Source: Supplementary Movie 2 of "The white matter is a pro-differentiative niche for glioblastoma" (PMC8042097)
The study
The authors inject GFP-labelled human G144 glioma stem cells, a patient-derived glioblastoma line, into the brains of immunocompromised mice, then compare tumour cells from the tumour bulk, grey matter and white matter to test how the surroundings affect tumour cell identity.

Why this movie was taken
It belongs to a test of how stable the identity of tumour cells is once they leave the brain. Tumour cells positive for O4, a surface marker of pre-oligodendrocytes, were sorted by FACS from the corpus callosum (a white matter region) of G144 tumours. They were seeded in serum-free stem cell medium with the mitogens EGF and FGF and followed by time-lapse for morphology and proliferation. Culture lasted 7 days. O4 was used for sorting; the movie is a single greyscale panel with no colour marker visible. The file has 78 frames; no clock or scale bar is visible, and the frame interval is not given. Movies 2 and 3 are two examples of the same experiment and share one description.

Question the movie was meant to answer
What happens to the shape and division of O4+ tumour cells cultured away from white matter with mitogens?

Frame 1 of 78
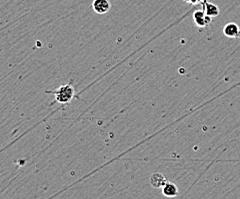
These are human glioblastoma stem cells that had taken on a pre-oligodendrocyte-like state in the mouse corpus callosum, displaying O4, a sulfatide-related surface antigen of late oligodendrocyte progenitors. In normal development, cells at this stage leave the cycle and grow branched processes as they head toward myelination, while EGF and FGF signal through receptor tyrosine kinases and Ras–ERK to favour division and a progenitor state. Taking the cells out of white matter and giving them both mitogens therefore asks whether the differentiated state is locked in or reverts, with loss of branches and renewed division as the readouts.

At the start the cells are sparse and mostly round with bright phase halos, so they have barely spread, as expected after dissociation and sorting strip their processes and adhesions. One cell is ahead: it has anchored and extends several short, thin processes from a granular soma, probably rebuilding its arbor. A few others sit in a small cluster, and near another round cell lies a pale, grainy body that has lost its halo and is probably a dead or dying cell. The long straight lines are probably scratches in the plastic, not cell processes. A single frame cannot show whether any cell is cycling.

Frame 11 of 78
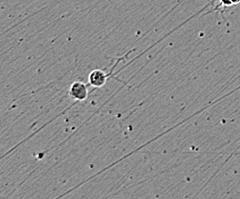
The anchored tumour cell rebuilds a process arbor, then simplifies and polarises it. Its short processes branch around the soma, as the first note guessed. They are then pared down to about three long, thin ones, and finally to two at opposite poles, one much longer. Such growth and pruning probably reflects microtubule extension with actin-driven tips, stabilised only where they adhere. Two poles resemble an early progenitor more than a multibranched pre-oligodendrocyte, but shape alone cannot prove reversion.

By the end, a second round, bright cell sits on the base of the longer process, where there was one cell. It looks like a daughter, but a loose cell that has settled there fits better. The founder is never caught rounding into a larger ball, its soma is no smaller afterwards, and the process continues beyond the newcomer on its old course. A loose round cell at the field's lower edge one frame earlier has also gone from its place. Division between frames is not excluded, so cell-cycle re-entry is not yet shown. Two of the isolated round cells left their places within a frame or two, so they were poorly attached; the pair near the lower edge was lost mostly to field drift.

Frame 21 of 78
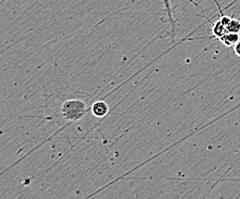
The founder turns briefly into a bipolar, progenitor-like spindle, then gives up its processes and flattens. It first moves about one and a half soma diameters along its longer process, whose outer part breaks into beads and is left behind. It sends out fine processes and draws into a spindle with one thick leading process ending in a splayed, growth-cone-like tip and a thinner process on another side. These shorten and break into beaded pieces, leaving fragments cut off from the soma.

The soma ends broad, grainy and without its halo, covering about half as much area again as before, with a few fine processes still around it. This fits a cell spreading thin as it trades its arbor for broad adhesion, since a thin cell gives little phase halo. Swelling before death can look similar and is not yet excluded. Loss of the arbor without any visible division suggests that shape changes first, though O4 is unmeasured.

The round cell stays bright and unspread. It ends clear of the founder, having slid about a diameter between frames without touching it, so it is barely attached and its viability is unknown. The nearby cluster extends branched, later straighter processes; field drift brings more of it into view, so its apparent growth cannot be read as proliferation.

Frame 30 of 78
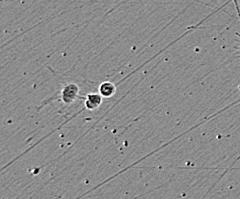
The flattened founder is alive and divides here, the first well-supported sign that an O4-sorted cell has re-entered the cycle. It keeps its broad, grainy body and fine peripheral processes for most of the interval, showing that its weak halo meant thinness and not death. It then abruptly rounds into a bright ball, distinctly larger than the unspread round cell pressed against it, with small remnants around it, probably retraction fibres. Such rounding fits mitotic entry, when adhesions loosen and cortical actomyosin tension and internal pressure rise (PMC4148660, PMC10104879).

By the end, three bodies stand where there were two. An oval cell and a smaller, lobed one are joined by a thin strand, probably a cytokinetic bridge, beside the still-round cell. Furrowing falls between frames, and blebbing could still explain the lobed outline. The oval cell already has a process, suggesting rapid respreading. Division fits renewed cycling under EGF and FGF, although O4 loss is untested. If the file spans 7 days, this is about day 2.6. The round cell's viability remains uncertain.

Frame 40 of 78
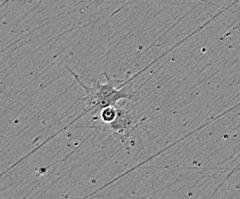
Both daughters survive and respread after division, returning to an adherent, motile state. The lobed body smooths into an oval cell matching its partner, and the strand between them is lost, as expected after abscission. This strengthens the case for division and makes blebbing or fragmentation unlikely. Both then flatten into broad, grainy sheets without halos, one slightly ahead of the other, probably as new integrin adhesions and Rac-driven actin spread the membrane.

The daughters next migrate until they nearly touch, and a bright, curved edge appears between them, probably a ruffling lamellipodium. By the end, one has several pointed processes, including a long thin one, while the other stays flatter. Process-bearing shape thus returns after division, but it is irregular and multipolar, so it does not reveal whether O4 identity persists.

The unspread round cell stays bright. It slides by up to one or two of its own diameters between frames, at first well clear of the daughters and later against them, so it is loosely attached and is not simply dragged by its neighbours. Its viability remains unclear. No further division is visible.

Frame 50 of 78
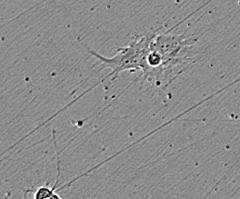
The two daughters divide again early in this interval, taking the family from two spread cells to four. One daughter abruptly loses its flat sheet and rounds into a large, bright ball, clearly bigger than the unspread round cell, as expected at mitosis. It is gone a frame later, when three bodies are present, one thick, dark and compact. A fourth follows by the next frame. All four soon separate into thin, pale cells that can be counted one by one, each with small dark spots that are probably nucleoli. The second daughter's own rounding is not seen and probably fell between frames. If the file spans 7 days, the ball comes about 26 hours after the previous mitotic rounding, a plausible full cycle. This fits sustained EGF/FGF signalling and argues against stable cell-cycle exit.

The progeny then spread with bright, shifting ruffled edges, probably Rac- and Arp2/3-driven lamellipodia. They move apart and regather; by the end one draws out a long tapering process. They look more like broad, motile progenitors than branched pre-oligodendrocytes, though O4 is unmeasured.

The unspread round cell moves back and forth among them relative to fixed debris. The clustered round cells with fine, remodelling processes entered through a large field shift, so they do not count as proliferation.

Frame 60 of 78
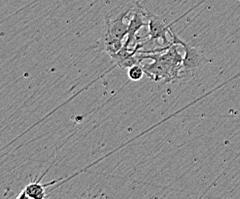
The tumour family keeps enlarging and divides again. The gathered cells first form a compact, ruffled group with radiating processes, including a dark, square cell at one margin. At that margin a body then rounds into a large bright ball, wider than the unspread round cell, and it is gone a frame later. This is best explained as mitotic rounding, about 28 hours after the previous one if the file spans 7 days. The family next covers a wider patch with more cell bodies and loosens into separate flat cells, one with a deep, concave edge between two anchored tips. By the end I estimate six or more cells, up from four. Borders overlap, so only one of the divisions needed for that count is seen.

The cells finally regather into a lacy patch with rounded gaps between bodies and arms. The concave edges suggest actomyosin tension between adhesions, and regathering probably reflects cell–cell adhesion, perhaps through N-cadherin. This broad, motile form still lacks a stable branched arbor, fitting a proliferative progenitor-like state, with O4 unmeasured.

The unspread round cell ends at the patch's edge. The separate round cells keep remodelling fine radial processes without spreading, so the response to mitogens is uneven.

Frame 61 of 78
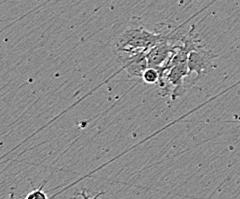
The tumour family rapidly remodels its contacts, turning from a lacy network into a denser, flatter patch. The large rounded gaps shrink to narrow slits and the long, taut strands across the group disappear, while granular sheets with pointed edge protrusions fill the space. Probably actomyosin-tensed arms released or shortened as Rac-driven lamellipodia spread into the gaps, although a slight focus change could also weaken edge contrast. The gaps were therefore transient, and the regathered form is not a fixed architecture. If the file spans 7 days, this took about two hours. Borders overlap too much to count cells, and no mitotic rounding is visible.

Relative to fixed debris, the patch shifts and the unspread round cell moves with it, as expected if the family pushes or carries it. The separate round cell has lost its thickest process, while branched tips from an unseen neighbour appear nearby. Field drift runs the wrong way to bring them in, so that neighbour has probably extended them or migrated.

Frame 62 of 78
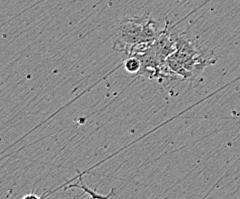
The tumour family stays together while its cells crawl past one another. Measured against fixed debris, the lower margin withdraws, uncovering dark specks that were already on the plastic, while a flat, grainy sheet spreads on the opposite side and another edge advances to touch a previously separate speck. The curved, taut edge seen last time is gone, and new bright ridges appear between bodies, probably ruffles or overlapping margins. This fits fast turnover of Rac-driven lamellipodia with rear detachment, without a stable polarity for the whole group. I see no mitotic rounding, and cell number cannot be read.

The unspread round cell moves a little over its own diameter, several times farther than field drift, probably pushed or carried by the family.

The neighbour hinted at by its tips now shows a thick, dark, forked process. Drift explains only a little of this, so it has extended or migrated inward. Its slender branching contrasts with the flat family, so shape still differs between cells under the same mitogens, though O4 status is unknown.

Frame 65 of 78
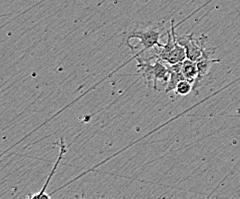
The tumour family contracts from overlapping sheets into a tighter, better-defined group. Bright, continuous borders now outline individual bodies, and rounded gaps reappear between arms at one edge. This probably reflects renewed actomyosin tension pulling on cell–cell contacts and thickening the margins, so the family cycles between spreading and gathering. I estimate seven or more bodies, in line with the earlier count. One next to the unspread round cell has partly rounded and thickened, which could precede mitosis but could equally be contraction; it is smaller and less sharply haloed than the family's earlier mitotic ball.

The unspread round cell crosses from one margin, over the middle, to the far side, about three and a half diameters against fixed debris, while the group itself barely moves. It is therefore probably handed along on top of the family, not dragged with the patch as a whole.

Outside the family, the separate round cell quickly shoots out one long process that thins and sprouts twigs at its tip. The forked neighbour withdraws, against the drift. Arbors thus remain labile, and process-bearing shapes persist despite the mitogens.

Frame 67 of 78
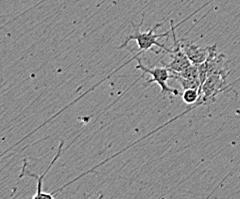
Two members of the family loosen from the main group and change from flat sheets to compact, star-shaped cells. Their grainy somas darken and their veils withdraw between tapering processes, one still reaching toward the patch. This probably reflects reduced Rac-driven spreading and more contractility, with microtubule-filled arms left where adhesions hold. The upper cell's curved outer arm keeps its tip in place. The lower cell's two dark arm ends coincide with specks that were on the plastic long before, so they are not cell swellings, and their stillness says little about adhesion. The remaining relatives flatten and spread away from this pair, against the slight field drift. The multipolar shape can therefore re-emerge within a lineage in the presence of mitogens, although it proves neither differentiation nor O4 expression.

The cell that had partly rounded flattens again without an identifiable daughter pair, so contraction now fits better than mitosis. The unspread round cell shifts with the patch.

The separate round cell's long process first shortens and forks into thin, beaded branches; one then lengthens again, showing continued arbor turnover.

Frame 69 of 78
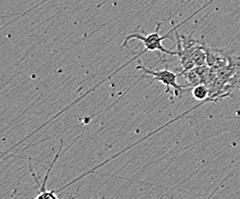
The two star-shaped tumour cells have not left the family. They are being drawn after it, which qualifies my reading that they were loosening away. Both somas advance about half a diameter toward the patch, well beyond field drift. The upper cell's outer arm keeps its tip in place and stretches into a curve behind it; the lower cell's trailing arm also lengthens, back to a fixed speck of debris. Curved arms now link each cell to its relatives. This resembles the process-led soma movement known in migrating glial progenitors, with actomyosin probably pulling the soma while old adhesions hold. The upper cell becomes rounder and loses several fine branches, so its star shape is already simplifying.

The other relatives spread farther from the pair, raise rounded ruffled edges and withdraw a long spike that had briefly thickened. The unspread round cell moves with them. I see no mitosis, and cells approaching the field edge make counting unreliable.

The separate round cell's shared stalk shortens until two thin, beaded processes arise near the soma.

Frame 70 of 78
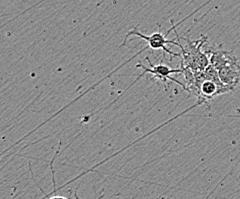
The two star-shaped tumour cells now behave differently, so they are not simply being towed after the family as I suggested. The upper cell rounds into a smooth soma with a brighter halo and edges toward the patch; its curved trailing arm stays anchored while two arms still reach its relatives. This could be mitotic rounding, since normal oligodendrocyte progenitors can keep processes through division. However, the soma is smaller than the family's earlier mitotic balls and contraction has looked similar before, so only a later daughter pair would show it. The lower soma shrinks and backs away from the patch, drawing its links into thin, straight processes, probably under tension.

The family pulls back from the field edge into a more compact group with clearer borders and ruffled protrusions. The unspread round cell moves about two-thirds of its diameter across it.

The separate cell's soma moves against the drift while its process tips stay nearly fixed, leaving the longer process thin and kinked. This suggests soma translocation along adhered processes.

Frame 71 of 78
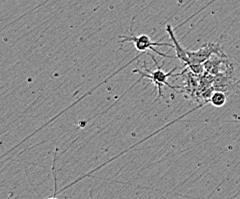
One family member now polarises: a thin spike on the upper margin thickens into a stout, tapering leading process with a blunt tip. Allowing for drift, it ends where the spike ended, so this is not a new outgrowth; cytoplasm and microtubules probably filled an already present filament. That end lies on a speck of debris older than the process, which may be where it adheres. The patch behind it becomes lacier without clearly advancing.

The upper star-shaped cell reverses and moves away from the family, its outer arm shortening as its two links lengthen. It is probably pulled along that adhered arm, so last note's edging toward the patch was brief. Its rounded soma now looks two-lobed, which could be early cytokinesis, but its overall size is little changed and no separate daughters are visible. The lower cell stays put, rounds, and spreads out more radial processes as its links thin.

The unspread round cell shifts to the patch's outer margin. The separate cell's long process straightens while its second branch nearly disappears.

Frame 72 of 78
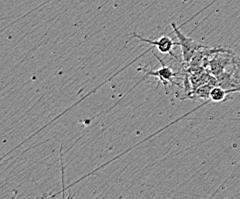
The upper star-shaped cell reverses again and is drawn toward the family, more than one soma diameter beyond field drift. Its links to the patch shorten while its outer arm lengthens from a nearly fixed tip, so anchored arms on both sides probably compete through actomyosin tension. It remains one rounded body, which weakens my suggestion of early cytokinesis. A dark band crosses it, but I cannot tell whether that is chromatin or optical contrast.

The lower cell stays put, loses its thicker links to the patch, and draws an arm back from the speck of debris it had reached. The stout leading process still ends at its own speck while its base widens into a veil, so spreading continues behind the tip.

The unspread round cell now meets a stout, straight process running away from the family. If it made that process, it is alive and polarising, but a neighbour beyond the field could own it.

The separate cell's soma leaves view against the drift, while its anchored process straightens behind it.

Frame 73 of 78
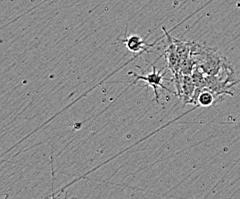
The upper star-shaped cell reverses once more and now largely releases the family, moving away by a little over one soma diameter beyond field drift. Its outer arm collapses to short twigs while the arm tips hold their place, so the soma was probably hauled along that adhered arm as adhesion on the family side failed. Only a thin, wavy trailing process remains, ending short of the patch. The cell is still one rounded body, further weakening early cytokinesis.

The lower cell stays put but contracts to a small, angular soma with stiff radial processes; its upper arm shortens while a downward one lengthens. Both cells thus remain multipolar and labile, despite the mitogens.

The family flattens and spreads toward them. The stout process still reaches its speck of debris, but the veil at its base narrows. The straight process no longer meets the unspread round cell, and curved, forked processes now extend from the patch nearby; it probably belonged to a family member, so evidence that the round cell is polarising weakens.

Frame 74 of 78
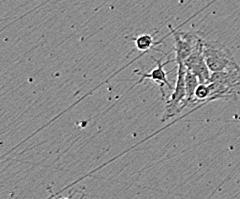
The tumour family sends a broad sheet out between the lower star-shaped cell and the scratch in the plastic, advancing about two soma diameters beyond field drift. Its flank facing the star-shaped cells becomes one long, taut edge, and bright borders again separate several elongated bodies. Probably Rac-driven lamellipodia extend the sheet while actomyosin tightens the flank between adhesions. The lower margin now lies nearly parallel to the scratch, possibly through contact guidance. The former stout process still ends at its speck but thins to a filament, so its filling was reversible.

The lower star-shaped cell stays put but exchanges arms: the downward one fades to a beaded remnant, while upper ones lengthen and branch, one curving back to the family. The upper cell pauses as a single rounded body, so its earlier rounding still has no daughter pair to support mitosis.

The unspread round cell shifts inward onto the family. A short, thick stub beside it could be its own process or a neighbour's edge. The separate cell loses its long process from view, leaving short twigs near the field edge.

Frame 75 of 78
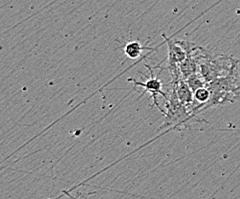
The tumour family switches from a tensed sheet back to a flatter, spread state. The long taut edge facing the star-shaped cells breaks up into a grainy, diffuse margin that has advanced little. At least five oval, granular bodies, probably perinuclear regions, now show within the patch. Probably actomyosin tension along that flank relaxed as thin veils spread between the cells' remaining adhesions. Fine, wavy processes now cross the scratch, so contact guidance is at most weak.

The lower star-shaped cell stays put but regrows its beaded downward arm into a long, kinked process reaching the family's lower margin. The upper cell creeps slightly farther away and extends a thin, straight arm toward its relatives. It is still one rounded body, so it has not visibly divided.

The unspread round cell moves about half its diameter across the patch and its adjacent stub disappears, leaving no sign of polarisation. The separate cell shows a short, thick process at the field edge, so its arbor is still turning over.

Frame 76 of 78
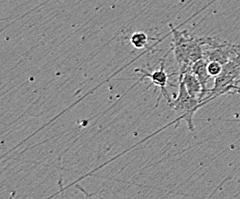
The tumour family contracts again and gathers its loose lower margin into one leading process. The fine, wavy processes that crossed the scratch are mostly gone; in their place a stout, tapering arm spreads from a triangular base and reaches farther across it. Microtubules and cytoplasm probably filled one of these thin explorers while the others retracted. Bright edges and a rounded gap reappear between the relatives, fitting renewed actomyosin tension, so the relaxed state was brief. The old filament still ends at its speck.

The unspread round cell travels a little over its own diameter across the patch beyond field drift, probably carried on the family.

The upper star-shaped cell barely moves and its inward arm thins; it remains one rounded body, with no sign of daughters. The lower cell stays nearly in place, simplifies its upper branches and thins its side arm, but keeps its link to the family. Near the field edge, the separate cell's short process thins and retracts slightly.

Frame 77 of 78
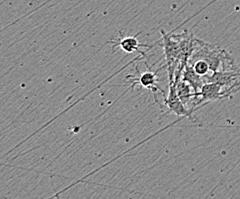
The tumour family abandons its newest leading process and pulls tight again. The stout arm that crossed the scratch is gone from its drift-corrected position, leaving only fine wisps at a rounded lower margin. It was therefore another reversible probe, not a lasting front. The flank facing the star-shaped cells draws into a long, straight edge below the old filament. Within the patch, bright gaps open around a faint strand that darkens into a taut bridge to a sharp-edged, angular relative. This fits actomyosin tension on retained cell–cell contacts, although a cytokinetic bridge cannot be excluded.

The upper star-shaped cell barely moves but rapidly regrows a crown of radial processes. It is still one soma, so its earlier rounding has produced no visible daughters. The lower cell shifts slightly away from the family, with a dark swelling on its thinned link.

The unspread round cell travels about half a diameter. Near the field edge, the separate cell's processes vanish by more than drift explains, suggesting retraction.

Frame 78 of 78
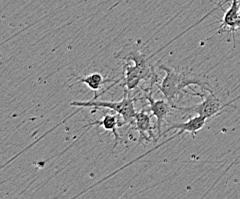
The tumour family breaks its taut sheet into an open network, which finally lets me count it. About seven granular bodies show, joined by thin arms around wide gaps; with the two star-shaped cells, that makes roughly nine. This supports repeated division of one founder, though overlapping cells leave the count approximate and an unseen arrival cannot be ruled out.

The long flank and dark bridge are gone, probably because actomyosin tension fell and contacts narrowed into arms. One relative drives a stout process three to four soma diameters between the star-shaped cells, while another becomes a thick spindle. Beyond a large field shift, the upper star-shaped cell barely moves and loses most of its radial crown, still undivided; the lower shifts about half a diameter.

The unspread round cell is no longer identifiable. As it had been loosely attached and never spread, detachment is the likelier explanation, though it could be the new spindle. The process-bearing cell at the field corner enters through drift.

Overall, mitogens probably permitted renewed proliferation with mostly broad, labile shapes rather than a stable branched arbor. Without O4 measurement, identity reversion remains an inference.

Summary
G144 glioblastoma cells sorted as O4+ are freed from white matter and held under EGF and FGF, which are known to drive Ras–ERK signalling and favour progenitor division. One adherent founder rebuilds a process arbor, prunes it to two poles, then loses it and flattens by frame 21. A second round cell beside it from frame 11 is more likely a loose cell that settled than a daughter. The founder rounds into a large ball at frame 29 and is two cells at frame 30 (day 2.6, if the file spans 7 days and a frame is about 2.2 hours). One daughter rounds at frame 41, four cells are present by frame 43 (day 3.9), and another cell rounds at frame 54 (day 4.9). I estimate six or more cells at frame 60 and about nine at frame 78, counting two star-shaped ones. From frame 60 the family alternates between flat sheets and tensed networks, probably through changing lamellipodial spreading and actomyosin pull. Two members turn star-shaped by frame 67 and keep remodelling. The round cell never visibly spreads, slides about loosely and cannot be identified at the end.

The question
Away from white matter and with mitogens, O4+ tumour cells can divide repeatedly, and most of this family becomes broad, flat and motile without a stable branched arbor. The movie answers this well for division and partly for shape. Frames 29–30, 41–43 and 54–55 show rounding followed by more bodies, although furrowing falls between frames and overlap limits later counts. The companion clone in Movie 3 also loses its processes, flattens, and then divides after rounding into a ball. Shape is mixed: frames 67–78 show star-shaped relatives, and separate cells keep fine processes without spreading. There is no mitogen-free or O4-negative comparison, and O4 is not measured. Renewed proliferation is therefore well supported, but loss of pre-oligodendrocyte identity remains an inference.

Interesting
First, the founder gives up its arbor and flattens about eight frames (17 hours) before its first mitotic rounding (frames 21–29), and the founder in Movie 3 does likewise. Shape may therefore be lost before the cell commits to divide, or both may follow from mitogen signalling. I am confident of the order, not its cause. Live O4 labelling with a cell-cycle reporter, with and without EGF/FGF, would test it.

Second, star-shaped cells re-emerge within the proliferating family despite the mitogens (frames 67–78). They could be differentiating, pausing in the cycle, or only contracting. The upper one rounds but stays smaller than the mitotic balls and yields no visible daughters over eight frames. The shape change is clear, but its meaning is uncertain. SOX10 and Ki67 staining after live imaging would separate these.

Third, the upper star-shaped cell shuttles toward and away from the family by about a soma diameter per frame (frames 69–73), while its outer arm holds its place. This suggests opposing contractile arms decide soma position. I am fairly confident of the movement, less of the force; other apparently fixed tips coincide with debris on the plastic and cannot be counted. Laser-cutting single arms or myosin II inhibition with blebbistatin would test it.

